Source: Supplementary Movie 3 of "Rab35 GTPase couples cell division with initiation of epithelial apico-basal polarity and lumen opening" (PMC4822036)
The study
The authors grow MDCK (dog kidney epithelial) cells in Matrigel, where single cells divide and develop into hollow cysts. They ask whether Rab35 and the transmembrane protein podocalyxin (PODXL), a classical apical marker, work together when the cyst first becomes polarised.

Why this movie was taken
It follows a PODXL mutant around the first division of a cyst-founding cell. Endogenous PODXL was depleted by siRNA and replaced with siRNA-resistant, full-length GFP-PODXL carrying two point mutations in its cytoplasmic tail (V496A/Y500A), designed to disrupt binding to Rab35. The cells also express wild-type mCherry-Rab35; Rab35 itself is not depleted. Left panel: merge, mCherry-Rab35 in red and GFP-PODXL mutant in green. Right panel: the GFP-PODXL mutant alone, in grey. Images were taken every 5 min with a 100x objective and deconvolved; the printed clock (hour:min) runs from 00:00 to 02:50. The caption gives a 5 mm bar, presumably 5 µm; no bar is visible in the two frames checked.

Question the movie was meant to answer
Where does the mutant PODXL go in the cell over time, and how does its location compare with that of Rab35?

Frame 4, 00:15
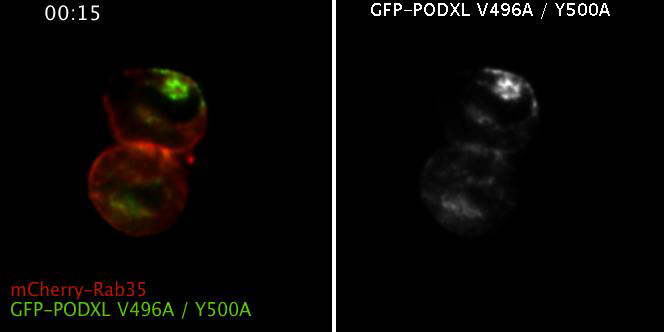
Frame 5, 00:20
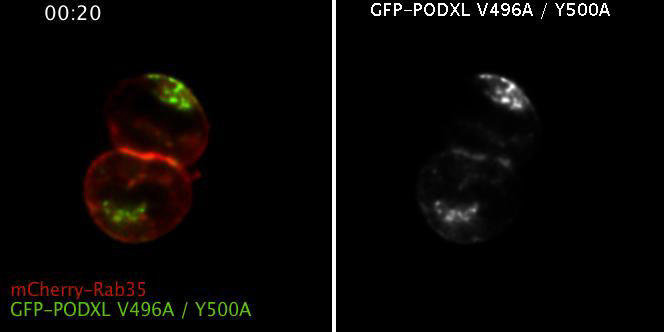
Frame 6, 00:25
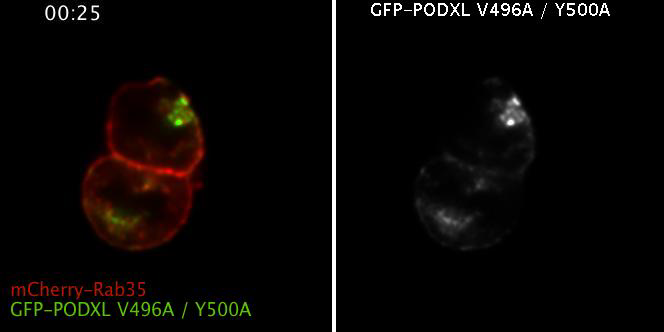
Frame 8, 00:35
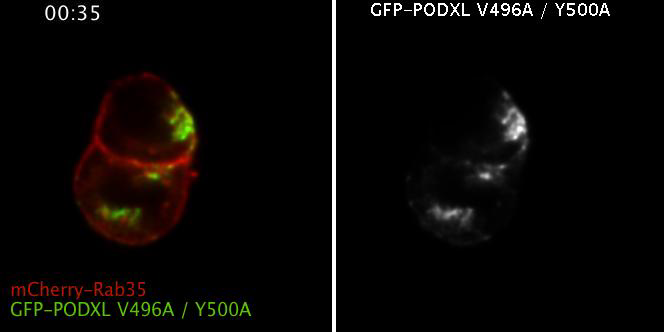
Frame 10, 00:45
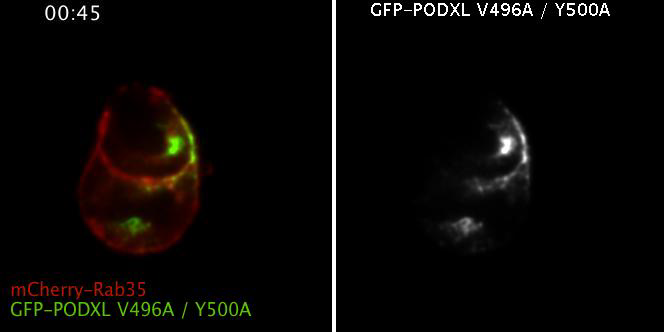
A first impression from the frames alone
The upper daughter's PODXL store seems to travel along one flank toward the contact edge, and a PODXL surface appears along its route. Seen: the main PODXL cluster lies near the distal pole at 00:15, farther down the flank at 00:25-00:40, smaller and near the contact edge at 01:00, and a bright cluster sits at that edge at 01:05-01:20. The continuous outer PODXL line forms on this same flank from about 00:45. The notes treat these as separate stores. Known: the centrosome with its recycling endosomes often moves toward the new interface after division. Inference: one pericentrosomal store may be reorienting correctly toward the interface while releasing the mutant sideways onto the outer membrane. The defect would then lie in the last fusion or capture step, not in moving the store. Cell rotation or separate clusters coming into focus are alternatives, because the store nearly vanishes around 00:55-01:00.

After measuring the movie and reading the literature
Apical protein store approaches interface, outer surface fills
In one dividing kidney-cell pair, the upper daughter's store of mutant podocalyxin moves about halfway toward its sister while the nearest outer surface fills with the protein, but the bright spot later seen at the contact edge is probably not that store arriving, and the one-sided filling was clear in only 1 of 4 daughters measured.

The decisive experiment, marking the store and following its protein, cannot be run on these movies. The substitute test, whether the outer surface fills first beside the store, is clear in only 1 of 4 daughters of the two inverting doublets. The claim below is therefore limited to one upper daughter.

When the founder cell divides, PODXL is internalised and gathers in each daughter. The first reader proposed that the upper store travels down one flank to the contact edge, shedding PODXL outward.

The approach is real. The store falls from about 53-74 px above the contact at 00:15-00:20 to 30-38 px by 00:40-00:50 in a cell 81-92 px tall, then stalls. The contact does not tilt enough to mimic this; rotation of the upper cell alone or in depth is not excluded. The same flank's rim brightens from 49 at 00:25 to 214 at 01:05, while the opposite flank stays at 12 or less through 01:10 although its Rab35 outline is in focus. Rim and store are separate structures from 00:45.

Arrival at the edge is not supported. Edge or near-edge signal and the inner store coexist at 00:50 and 01:00, and a dim inner remnant persists while the edge spot peaks. The edge signal is preceded by signal on the middle of the contact. I infer a mainly separate interface pool; some transfer remains possible because the inner store dims meanwhile.

Several measurements weaken local release. The lower store also approaches, from 61 to 34 px, without a local patch. The Rab35-depleted daughters fill rather evenly, apart from a brief weak excess in one. The upper rim stays uneven to 02:50 without any store, and its peak does not track the store. Store loss and rim gain do not balance. A wild-type doublet in Supplementary Fig. 3a also has a brighter outer rim on one side, and the second mutant doublet there shows rim on both daughters early.

Store approach itself occurs in all three doublets opened, including without Rab35; one Rab35-depleted daughter's track jumps between clusters.

The paper already says that the compartments move to the interface, dim, and return PODXL to the matrix-facing membrane, and that the mutant behaves the same. Fig. 4h displays the one-sided line and edge spot. Centrosome work makes the inward move expected, and partly inverted doublets are common in normal culture. What is left is a filling order in one cell and a transient edge pool, both of small interest.

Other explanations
1) Edge spot is mainly a separate interface pool gathering along the contact (about 65%). For: coexistence, earlier contact-band signal, more Rab35. Against: 5-min steps, one plane, inner store dims as spot brightens.
2) One-sidedness belongs to this cell's geometry or membrane (nucleus against the other flank, membrane barrier) and not to release from the store (about 35%). For: 1 of 4 daughters; rim stays uneven to 02:50 without a store; the control PODXL-WT doublet in Supplementary Fig. 3a also shows a brighter outer rim on one side at 00:20-01:25. Against: the near/far contrast is very large and starts beside the store.
3) Line spreads from the contact-edge pool (about 20%): same side, lower flank brightest around 00:55-01:00.
4) Residual PODXL never internalised (about 15%): a check flank rim only 11 at 00:20, but store crowding and outline errors blur the first frames (a check gives high flank-rim sum at 00:20).
5) Upper daughter alone turning, or out-of-plane rotation (about 20%); whole-doublet in-plane rotation (under 5%).
6) Focus: about 30% for the 00:55-01:25 blinks, under 10% for the approach.

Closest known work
Nearest: PMC4822036 (source, opened): same approach, dimming and return to the outer membrane; left over is only the flank-first order in one daughter and the short-lived edge pool. PMC13553070 (opened, passages): MDCK centrosomes move from outside to between the nuclei after division with Gp135 around them before AMIS delivery; makes the approach expected; passages read do not cover the Rab35-binding mutant. PMC11609601 (opened, passages): 39% of doublets partially and 21% fully inverted in normal culture, read as unfinished endocytosis, so a partial outer patch is a known state; differs in proposed origin. PMC7360740 (opened, passages): inverted PODXL after IRSp53 or RAB35 loss, fixed cysts. Abstract only: PMC8933627 (Rab11-dependent centrosome movement to the bridge), PMC4976216 (cingulin/FIP5 tether). PMC4862332 (Mrozowska and Fukuda) could not be opened.

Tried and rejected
Automatic upper-store centroid merges inner store and edge spot after 00:55, so it was not used to claim arrival. In-plane rotation rejected by contact tilt. Green bleed-through as the source of red at the edge spot rejected: the equally bright lower store has R/G 0.33-0.41. Conservation between store and rim not shown. Generality of store-side filling tested and not supported. First version's 75% for the combined explanation split and lowered. Micrometre scale not used: movie and figure bars look inconsistent.

